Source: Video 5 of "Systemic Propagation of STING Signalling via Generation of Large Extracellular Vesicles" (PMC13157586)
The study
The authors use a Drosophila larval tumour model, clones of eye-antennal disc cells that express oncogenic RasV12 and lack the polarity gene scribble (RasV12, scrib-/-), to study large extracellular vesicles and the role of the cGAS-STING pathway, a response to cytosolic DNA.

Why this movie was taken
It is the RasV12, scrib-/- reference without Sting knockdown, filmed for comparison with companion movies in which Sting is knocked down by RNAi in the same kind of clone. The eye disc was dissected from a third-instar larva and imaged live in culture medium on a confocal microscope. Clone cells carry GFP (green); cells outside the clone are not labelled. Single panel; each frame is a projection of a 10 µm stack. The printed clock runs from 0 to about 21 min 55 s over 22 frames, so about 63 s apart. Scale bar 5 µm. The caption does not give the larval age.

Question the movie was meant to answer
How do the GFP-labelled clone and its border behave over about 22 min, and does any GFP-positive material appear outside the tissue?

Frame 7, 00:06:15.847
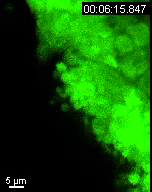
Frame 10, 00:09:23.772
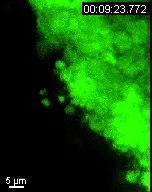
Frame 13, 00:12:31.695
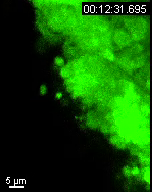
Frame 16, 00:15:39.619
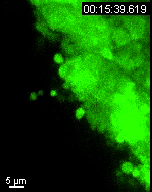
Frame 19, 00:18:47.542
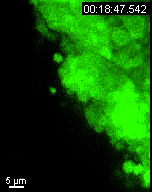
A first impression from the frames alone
Outlying GFP bodies repeatedly line up in a row pointing away from the clone, like beads on an unseen strand. Seen: at 10:26 two outer bodies, the small bright body and a dim body near the margin lie in a nearly straight file leading out from the clone. At 15:39 the two outer bodies and the small bright body again form a row. Between these times the outer bodies shuffle, pair and triple within the same few micrometres instead of dispersing. Known: dying cells can form beaded protrusions that break into vesicles, and retraction fibres can carry vesicles. Inference: several bodies may share one thin protrusion or matrix strand, so vesicles could arise by beading of a protrusion as well as by single-bleb scission. Chance alignment in a projection is a real alternative, because the 09:23 and 14:36 arrangements are less linear.

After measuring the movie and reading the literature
Vesicle row by fly tumour is probably chance
Small fluorescent bodies beside a fly tumour clone fall into a clearly straight line in only one of six testable frames, about what chance would give, and no joining strand is seen between them.

Tests that would settle a shared strand could not be run: there is no membrane or matrix label, no depth, and one frame a minute. What follows rests on one group of bodies in one movie.

The bodies beyond the middle margin are real, and the authors arrow such blebs and vesicles in Fig. 3c. The row is not secure. The small bright body and the outer bodies are straighter than chance in 1 of 6 testable frames, frame 11, with p 0.03 by one null and 0.041 by another. One such frame in six is expected 17% of the time, and the six together show no excess. The second row cited, 15:39, is ordinary (p 0.24 and 0.26). With the dim margin body the frame 11 file bends 47 degrees. The test does find planted rows, always at 0.1 µm jitter but only in 62-75% at 0.3-0.5 µm, so a floppy row could escape it.

No strand is seen in the six frames where the gap could be judged; an added strand of five grey levels would have been read. Two of these gaps, frames 13 and 15, exceed the dark-zone limit slightly, which I put down to tissue haze. In frames 11-12 the gap is lit, the bodies are close, and a bridge cannot be excluded. A very thin or GFP-poor strand would be missed.

Other results speak for a link. Steps of the bright body and the outer centroid correlate at 0.56 (p 0.018), though on seven steps and four pairings, and at 0.35 (p 0.11) for the linked outer body. The outer bodies also stay close in 8 of 8 frames. No step in the group can exceed 5.77 µm, against 7.4-9.5 µm expected for free spheres in water, although drag near glass would lower that to 4.3-5.5 µm. So the slow motion is suggestive, its cause untested. All outer bodies are gone at frame 17 while the bright one stays.

In Video 4 a brief file of margin bodies breaks while its outer member stays. No free row was seen in the sampled frames of 5 other movies.

Beaded release is known from dying monocytes; caspase knockdown did not change vesicle number here. I conclude that the row is most likely chance among vesicles that move little, and that a shared protrusion is not supported, though not excluded.

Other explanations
1. One thin cell protrusion beading into vesicles, about 8%. For: frame 11; the 0.56 correlation. Against: gap contrast -1.2, -1.0, 1.1, -0.3, 1.6, -0.5 in frames 9, 10, 13-16, while an added 5-level strand reads 3.4-6.1. Against my reading: in frames 13 and 15 the values 1.1 and 1.6 exceed the dark-zone 95% limits of 0.3 and 0.4. In frame 13 the profile rises only towards one side; in frame 15 likewise, so I take these as tissue haze, not proven. Frames 11-12 have 14-32 levels in the gap, highest near the line; bodies are about 4 µm apart and their blur contributes, so a bridge cannot be excluded there. A strand thinner than about 0.2 µm (optical estimate, not measured) or without GFP would be missed.
2. Unlabelled matrix or membrane tether, about 10% as cause of the row, about 30% as cause of the slow motion. For: slow steps; matrix layer compromised in EM. Against: outers leave without A. Not testable here.
3. Sticking to or hindered motion near the glass, or confinement, about 40% for the slow motion. Discs sat in a glass-bottom dish. Wall drag alone gives 4.3-5.5 µm per step, still above the linked 2.40 µm (P 0.0008 or less), but linking favours short steps and the linking-free bound of 5.77 µm is compatible with it. Untested.
4. Apoptotic beaded protrusions, under 5%: caspase knockdown did not change EV number.
5. Medium flow moving A and outers together: not testable; tissue drift is too small.

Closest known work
Nearest opened: PMC4490561 (passages), apoptotic monocytes make beads-on-a-string protrusions that shear into 1-4 µm bodies. Same: micrometre bodies in a line. Differs: a visible protrusion on a dying cell; here no strand seen, and caspase knockdown leaves EV number unchanged. Left as new: nothing established.
PMC9091308 (opened, passages): breast cancer cells leave EV-rich hyaluronan trails. Same: tumour EVs kept near cells by matrix. Differs: migrating cells, labelled matrix.
Not opened, abstracts only: PMC11473597 and PMC5674152, migrasomes on retraction fibres; PMC4484459, large oncosomes shed from blebs; PMC8448080, protrusions as EV shedding platforms.

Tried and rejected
Video 4 lags and correlations in a check are withdrawn: the file repeats each image 10 times. On distinct images one Video 4 body moves 0.35 µm rms (3 steps) and another 0.45 µm (8 steps, largest 0.89, where the tracker may have shifted). Those two are at the margin and may be attached blebs, so they do not prove that free vesicles are restrained. Frames 13-14 not counted as rows. A single-frame body at (36,139) in frame 14 shows that some bodies do not stay, so the restrained ones are partly selected for staying.

